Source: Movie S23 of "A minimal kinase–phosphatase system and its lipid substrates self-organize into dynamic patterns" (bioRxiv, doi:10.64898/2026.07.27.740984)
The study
The authors put purified MavQ (makes PI3P from the lipid PI) and SidP (converts PI3P back to PI) on artificial supported lipid bilayers, add ATP, and image MavQ on the membrane. No cells are present.

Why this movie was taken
It tests the effect of membrane geometry. Thin chromium barriers on the coverslip divide the bilayer into small square corrals and narrow lanes between groups of corrals; all share the same solution above. The bilayer is 95% DOPC, 5% PI and a trace of ATTO 647N PE (a fluorescent lipid). Proteins: 50 nM MavQ (25% mEGFP-tagged) and 2 µM SidP (unlabelled). Confocal, single panel. Orange to pale is taken to be MavQ; whether purple is low MavQ signal or the labelled membrane is not stated. Black lines are taken to be the barriers. Printed clock 0 to 29 min, 30 frames, about 1 min apart; how 0 min relates to ATP addition is not certain. Scale bar 50 µm.

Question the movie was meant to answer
How does MavQ signal behave over time in the corrals and lanes, and how does behaviour in neighbouring membrane patches compare?

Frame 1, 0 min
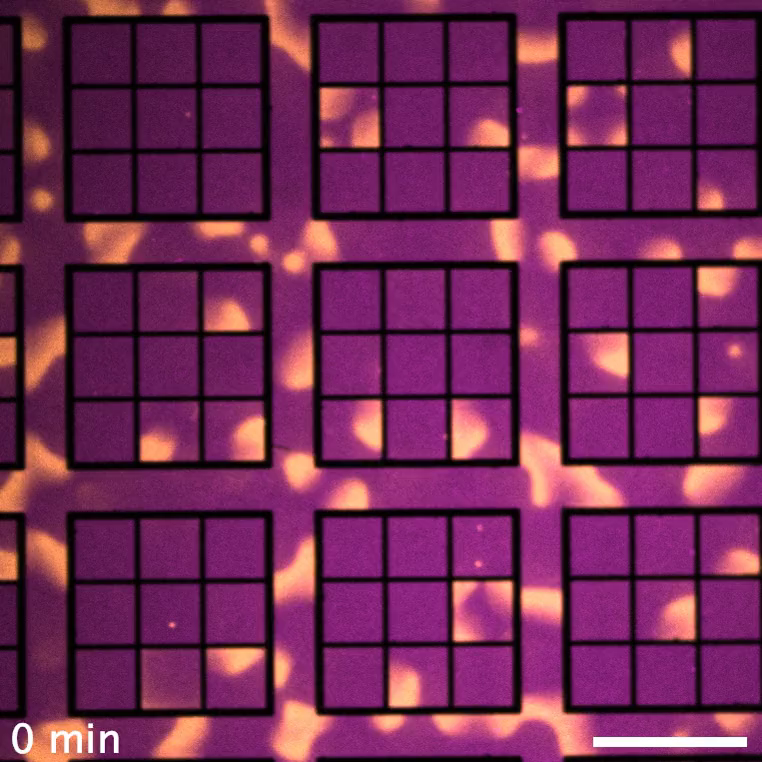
The system is a two-enzyme lipid cycle rebuilt without cells: MavQ uses ATP to phosphorylate PI to PI3P, and SidP strips that phosphate off again. Earlier work on these effectors reported self-organised, oscillating membrane patterns, probably because MavQ is recruited by its own product and so reinforces itself locally, while SidP erases the PI3P. The chromium barriers stop lipids and membrane-bound protein diffusing between patches, but every patch draws on the same enzymes and ATP in solution. The experiment therefore asks whether patches behave independently or stay in step, and how their size and shape matter.

MavQ is already patterned at clock 0, so the reaction is probably under way. It is concentrated in discrete domains in the lanes and in a minority of the roughly 20 µm corrals, while most corrals hold little. Neighbouring corrals differ sharply despite their shared solution, which fits lateral isolation. Many MavQ domains sit against barriers or in corners, and a few corrals hold it in several corners around a depleted centre; one has a faint, even signal. Some domains have one sharp edge and one that fades, as a travelling front with a recovering tail would, but a single frame cannot show movement.

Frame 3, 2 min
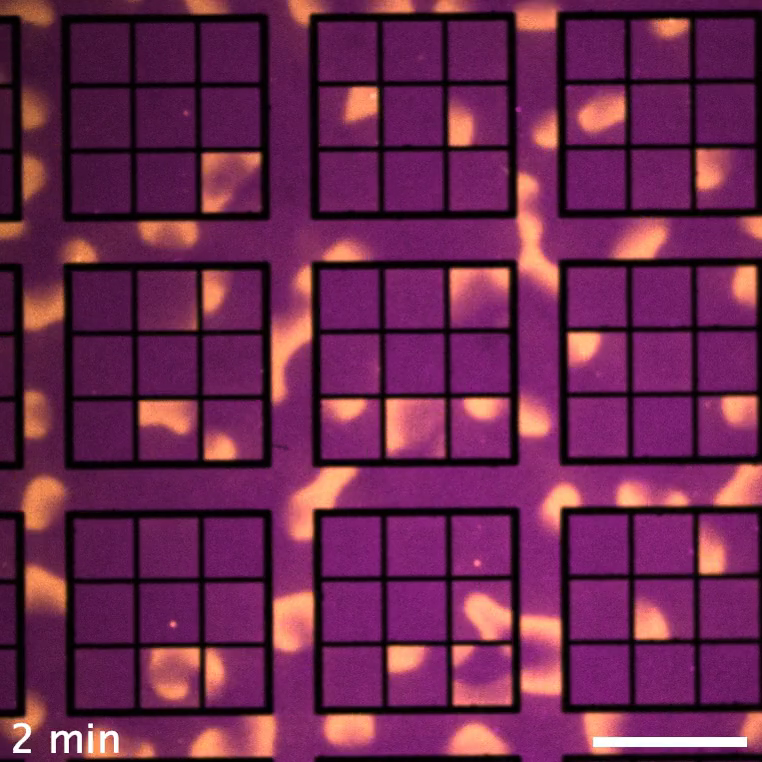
MavQ domains are travelling, and the corrals behave as separate oscillators. In many active corrals one domain circles along the walls, about a quarter turn or less per minute. Neighbours differ in position and even handedness: most appear to run clockwise, some anticlockwise, so the shared solution imposes no common phase. Lane domains instead migrate, merge and split.

The soft edge of several domains seems to face the direction of travel, so my tail reading may be backwards: MavQ probably accumulates gradually ahead, then SidP clears PI3P abruptly behind. One-minute sampling leaves this uncertain.

Four near-empty corrals switch on while most stay low, and one tiny MavQ spot vanishes, suggesting that ignition needs a rare, large enough PI3P fluctuation. The faint, even corral shows a likely startup sequence: MavQ moves to corners and edges by 1 min, then forms a broken ring. Another corral is now faintly filling, which will test that order.

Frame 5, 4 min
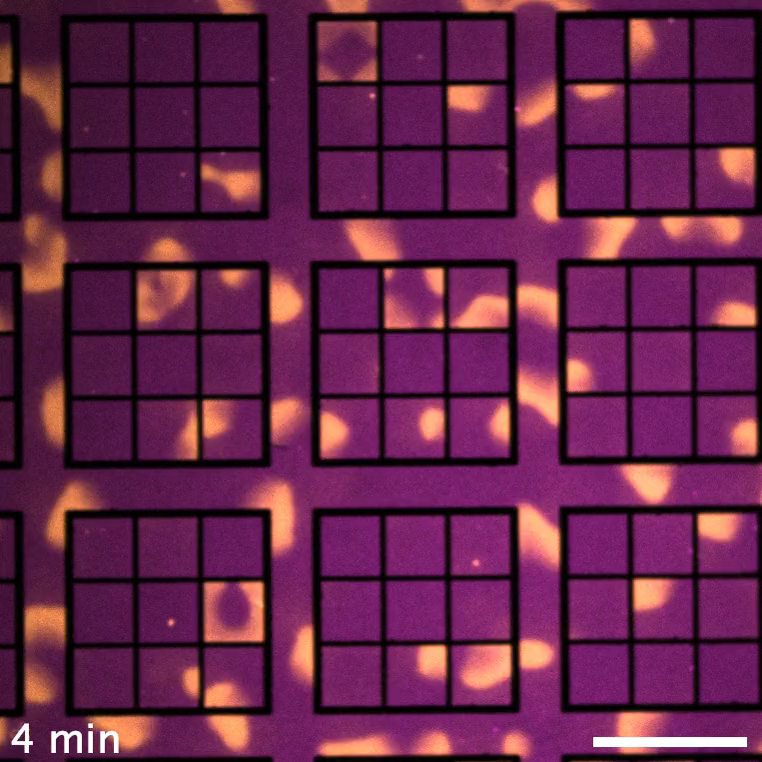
Quiet corrals are igniting through a short, repeatable sequence, while a few active ones die out, so each patch can switch state on its own. The corral that was faintly filling confirms the proposed order: MavQ takes the corners around a depleted centre by 3 min, then forms a broken ring. Three other near-empty corrals start too, and in two of them the faint signal rises first along one wall or corner, so startup need not be even, as I implied. SidP probably clears the middle while corners persist, perhaps because walls limit lateral loss of PI3P or MavQ.

Several older rings condense into one compact domain, which may be the stage before circling; established domains keep circling in both directions. In two corrals the domain shrinks and essentially vanishes against a wall or corner by 4 min. Their neighbours keep going, so general ATP exhaustion is unlikely; more probably the MavQ patch fell below the size at which self-recruitment outpaces SidP.

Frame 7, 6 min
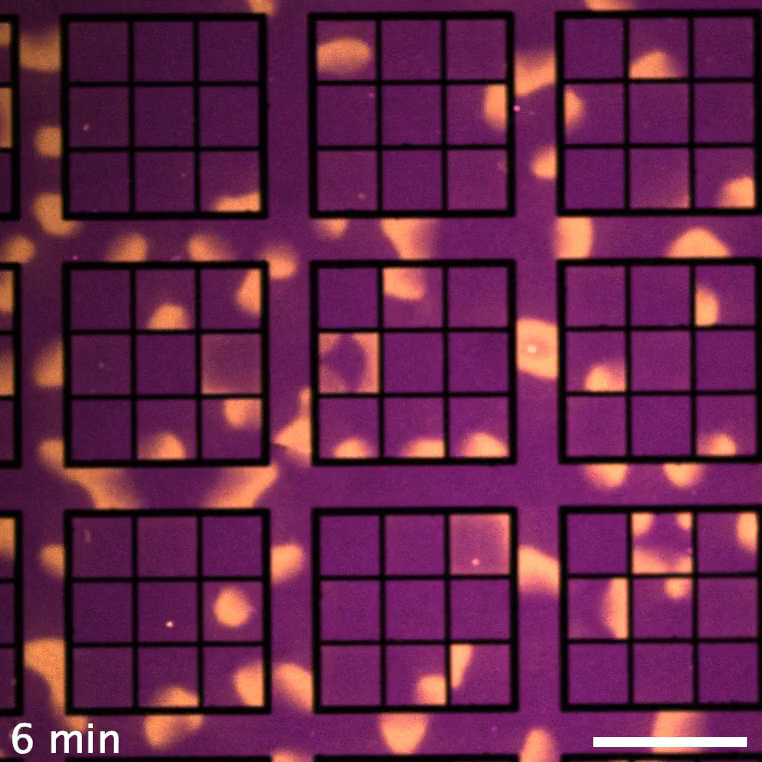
Whole corrals are switching from low to high MavQ within about a minute, then condensing into single domains. Two near-empty corrals have filled almost evenly by 6 min. A third filled evenly by 5 min and held MavQ mainly in corners a minute later. A fill this fast probably reflects MavQ recruited from solution across the whole patch, with PI3P feedback, rather than one spreading front. One corral in the same group went from nearly empty to a ring to one wall domain in two minutes, and older rings also became compact, which supports condensation as the step before circling.

Failure also continues: a large MavQ domain shrank into a corner and was gone by 6 min. Three adjacent corrals now all hold MavQ at the same wall, but one got there anticlockwise and two clockwise, so this alignment looks coincidental.

In a lane, two MavQ bands approached soft edge first and merged, which favours the soft edge as the advancing one.

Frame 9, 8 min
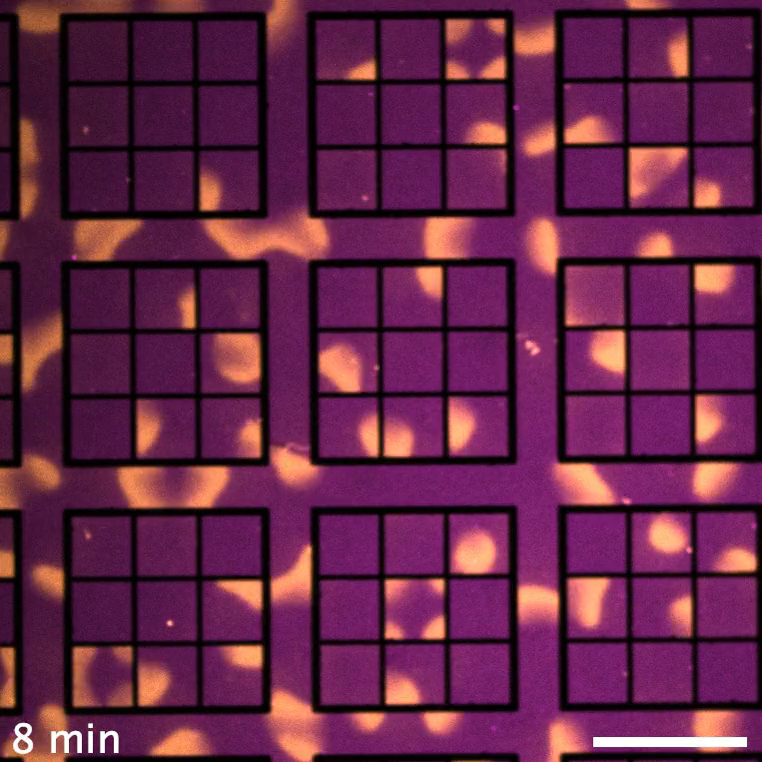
The corrals are running through ignition on a reproducible schedule, although each starts at its own time. Two corrals that were evenly filled at 6 min held MavQ mainly in corners and along walls at 7 min, and in one compact domain by 8 min. Three more went from almost empty to corner or ring patterns over the interval, and another is filling faintly. The wait to ignite therefore varies widely while the program that follows takes about two minutes, as expected if a rare PI3P fluctuation trips MavQ's positive feedback and SidP then carves the pattern.

The three adjacent corrals aligned at one wall have separated, one anticlockwise and two clockwise, as their opposite rotations require, so a shared position at one moment does not by itself show coupling. Two of these domains, turning in opposite directions, now face each other across a barrier almost as mirror images; whether that reflects an influence between them cannot be told from one meeting.

Extinction continues: two corrals lost their domains, one after shrinking to a small spot. The lane ring left by two bands that met head-on also contracted and vanished, so collapse does not require corral confinement. Elsewhere in the lanes, domains merged again.

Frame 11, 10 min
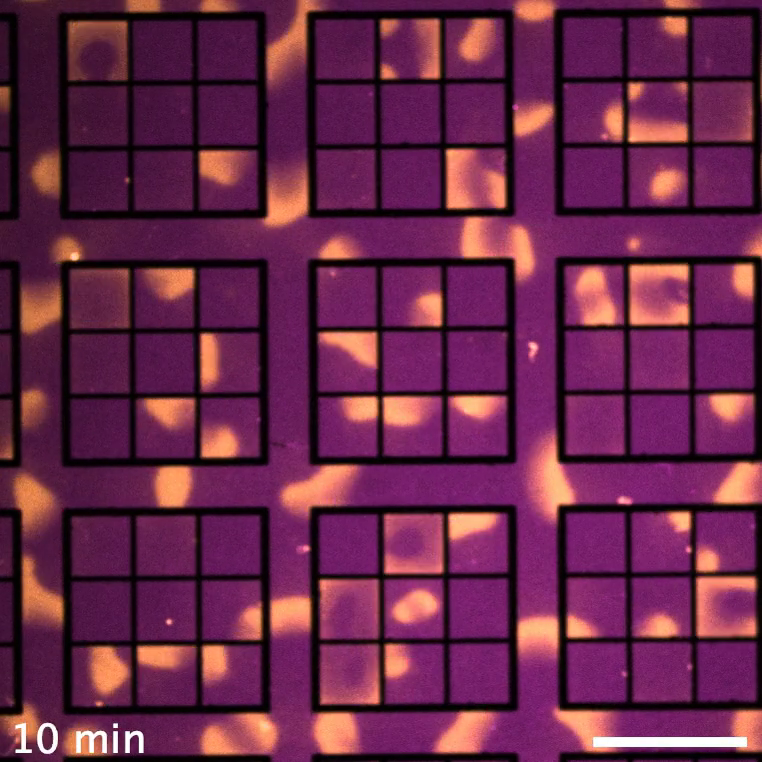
Ignition is now outpacing extinction: about ten corrals switch on between 8 and 10 min, while four lose their domains. Three near-empty corrals within one group fill during the same minute. The corrals that stay quiet show no matching rise in MavQ signal, so nothing points to a general increase in background PI3P and chance clustering may be enough.

Several new fills already have a dim centre while MavQ is still weak, so SidP probably gains ground there before recruitment peaks. An older corral completes the program, its corners becoming a broken ring and then one oval domain away from the walls. Walls may therefore favour MavQ persistence without being essential to it.

Extinction again involves shrinkage: two domains dwindle against walls before vanishing. The three counter-rotating corrals line up again at one wall, as independent oscillators with similar periods could, so this still needs no coupling. In the lanes, two bands that met head-on fuse and shrink to one compact domain, whereas a broad band turns into a crossing lane.

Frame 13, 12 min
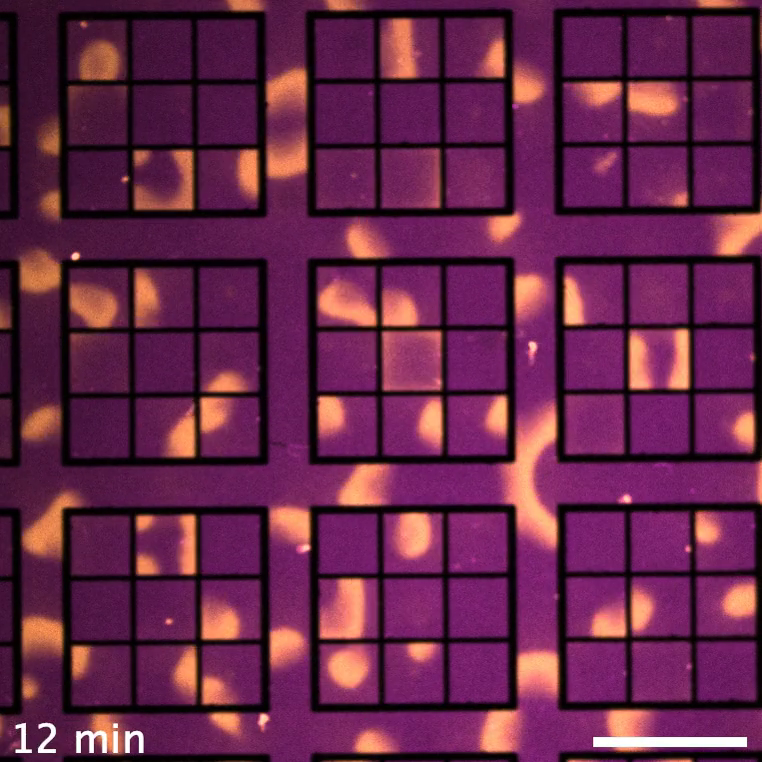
Extinction has caught up with ignition: about nine corrals lose their MavQ domains while roughly six switch on. With losses this frequent, a field-wide rise in PI3P favouring ignition looks unlikely; the earlier burst was probably chance clustering.

New corrals keep to the program, from even fill or dim-centred ring to corners to one domain, but the program can fail at any stage. One corral went from faint fill to corners and arc to almost nothing in two minutes. In two others MavQ condensed into an oval and vanished the next minute, as did the older oval away from the walls. Another oval reached a wall and survived, although one persists largely detached, so walls may stabilise small MavQ domains by limiting lateral PI3P loss to SidP.

Established domains keep circling in both directions, while one corral carries a straight band that sweeps from wall toward wall. In the lanes, a stretched domain splits in two and a crescent widens into a broad arc.

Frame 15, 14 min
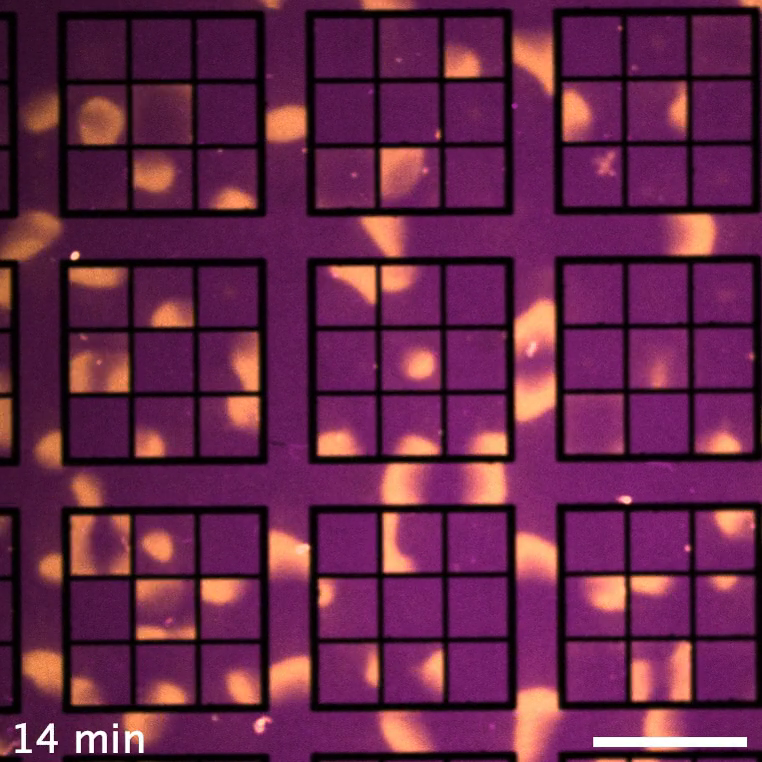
MavQ waves are now clearly shaped by where the membrane lets them go. At a lane crossing, a large crescent breaks into three bands that move into separate lanes, soft edge first. Two of them now face bands coming the other way, which further supports soft fronts as sites of MavQ recruitment ahead of PI3P removal by SidP. In a corral, the straight band reaches the wall, thins and disappears by 14 min, probably because no unconverted membrane remained ahead while SidP erased what lay behind.

Starts and losses are roughly balanced. The evenly filled corral became a walled C-shape, then one compact domain away from the walls. Another condensed to an oval and has almost vanished, while a third stays faint and even, so the first rise does not commit a corral to the two-minute program. The oval that had reached a wall by 12 min is gone by 13 min, so wall contact alone does not rescue a new domain.

The three counter-rotating corrals align again after a quarter turn in two minutes. Recurrence about every four minutes fits opposite rotations with a shared period near eight minutes, making "coincidental" too strong a word; coupling is still not required.

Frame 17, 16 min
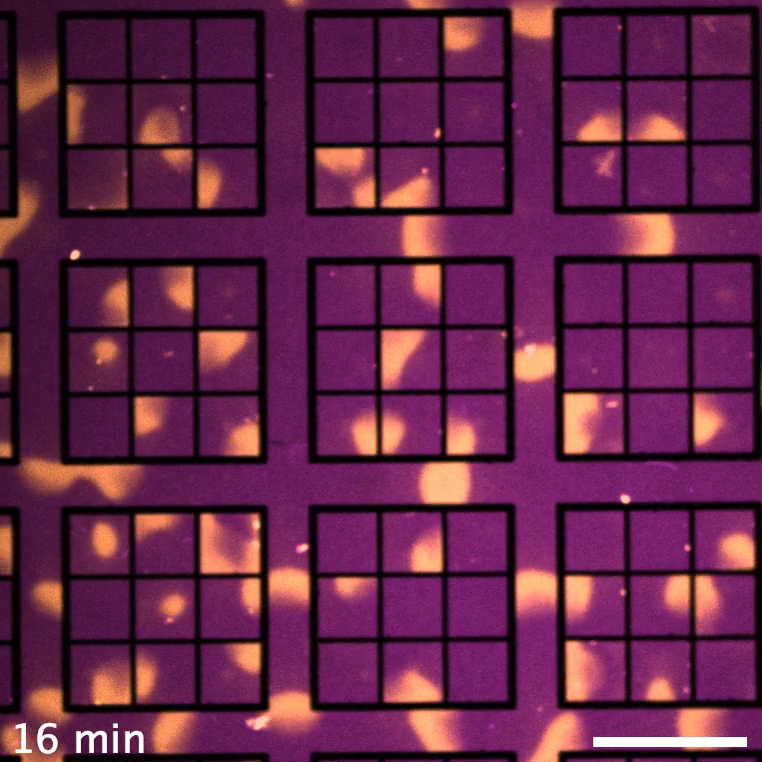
Corrals held at a weak, even MavQ level are tipping together into full pattern formation. All four that were faintly filled at 14 min form rings around depleted centres by 15 min, then break into one or two wall domains by 16 min. A fifth, nearly empty before, follows slightly behind. A faint fill therefore often precedes ignition, though one very faint corral has still not fired. Three other corrals lose their remaining MavQ.

Neighbours now look less independent than I argued. In several groups, adjacent corrals rotate in opposite directions as mirror images, and in at least three pairs their domains arrive opposite each other across a shared barrier. Repeated pairing makes local coupling plausible, perhaps through MavQ or SidP exchanging in the solution just above the barrier, although other neighbours remain out of phase.

In a lane, two bands close soft edge first and fuse into one block, again supporting recruitment at soft fronts.

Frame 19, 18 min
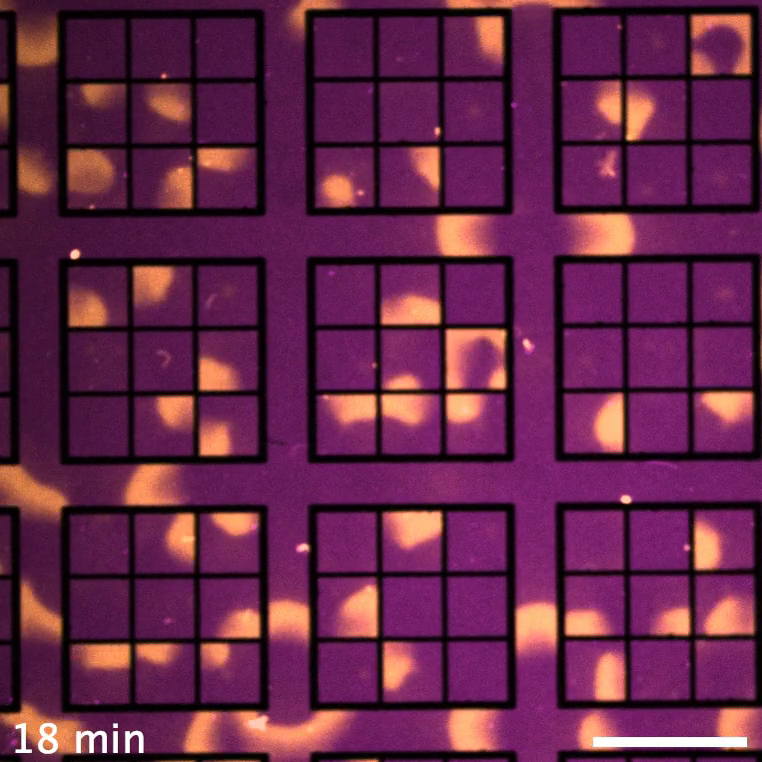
Head-on fusion of MavQ waves now looks like mutual annihilation. The block formed when two lane bands fused shrinks to a spot by 17 min and is gone by 18 min, and another lane block vanishes faster. Probably each soft front consumes the unconverted membrane ahead, so after meeting only the trailing edges remain, and SidP closes in from both sides. Two more bands now approach soft edge first, which will test this.

Coupling across barriers gains support. Three pairs of corrals counter-rotate as mirror images, their domains staying opposite each other across shared walls. Two lane bands also advance beside domains in adjacent corrals at matching pace. Local enzyme exchange through solution could do this, though barrier leakage is not excluded.

Three corrals run the startup program, including the very faint holdout, now a ring. Three small ovals detached from walls vanish within a minute, but so does a small domain that had just reached a wall, while larger ones persist. Small size is therefore the more consistent warning of loss, and any protection from walls is partial.

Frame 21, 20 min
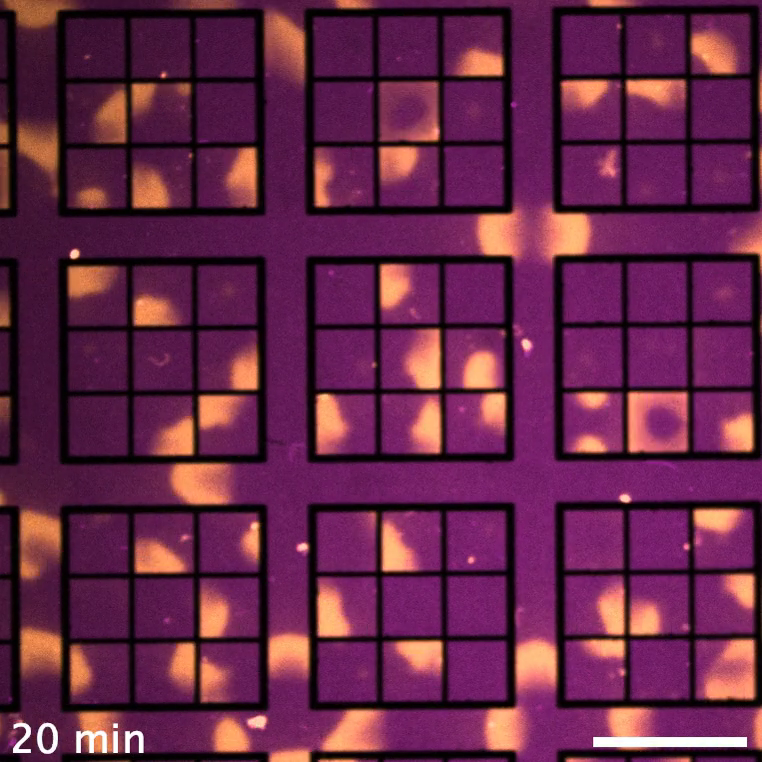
MavQ patterns are holding on: every fully visible corral active at 18 min remains active, while two others ignite and an older start-up resolves into one domain. Both new corrals go from near-empty to a dim-centred ring within a minute, so SidP probably wins the middle almost as soon as MavQ recruitment begins. A third, which ignited at 19 min, already holds one large domain. One established domain instead splits, its centre clearing so that MavQ survives along two opposite walls.

Several mirror-image pairs stay matched as they turn, supporting local coupling, but other neighbours rotate with the same handedness, so pairing is not a rule. My lane-to-corral pacing now looks coincidental: both lane bands continue straight while the adjacent domains circle away.

In the lanes, the two opposing bands close at roughly 7 µm/min each, soft edges first, but have not met, so the annihilation test remains open. At a crossing, an arc breaks apart into separate arms; one fuses with an oncoming band into a compact block.

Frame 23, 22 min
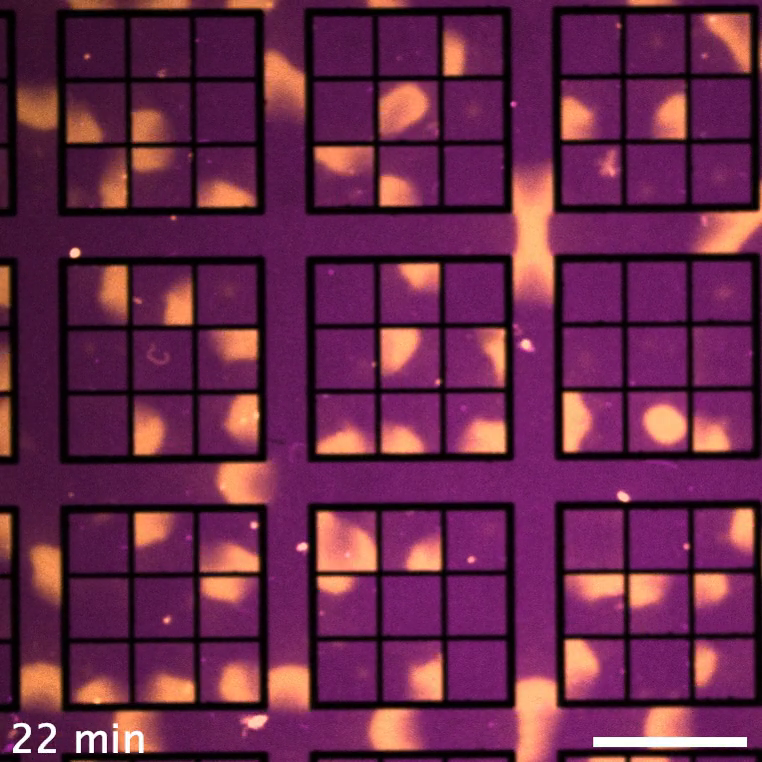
Colliding MavQ waves need not annihilate when fresh membrane lies to the side. The two opposing bands join at the crossing by 21 min and then, instead of shrinking to a spot, push out soft edge first into the two perpendicular lanes by 22 min, while sharp edges pinch in where they came from. This supports PI-rich membrane ahead as what sustains a wave: in a straight lane, fusion leaves none, whereas a crossing offers two exits. My annihilation rule therefore depends on geometry.

No fully visible active corral loses MavQ, and one more ignites as a dim-centred ring. Two older rings break up and condense into central ovals. Another detached oval reaches a wall, while the two-wall domain rejoins as one.

Some mirror pairs persist, but one pair rotating with the same handedness also comes face to face, passing in opposite directions along the shared barrier. Facing domains alone are thus weak evidence for coupling.

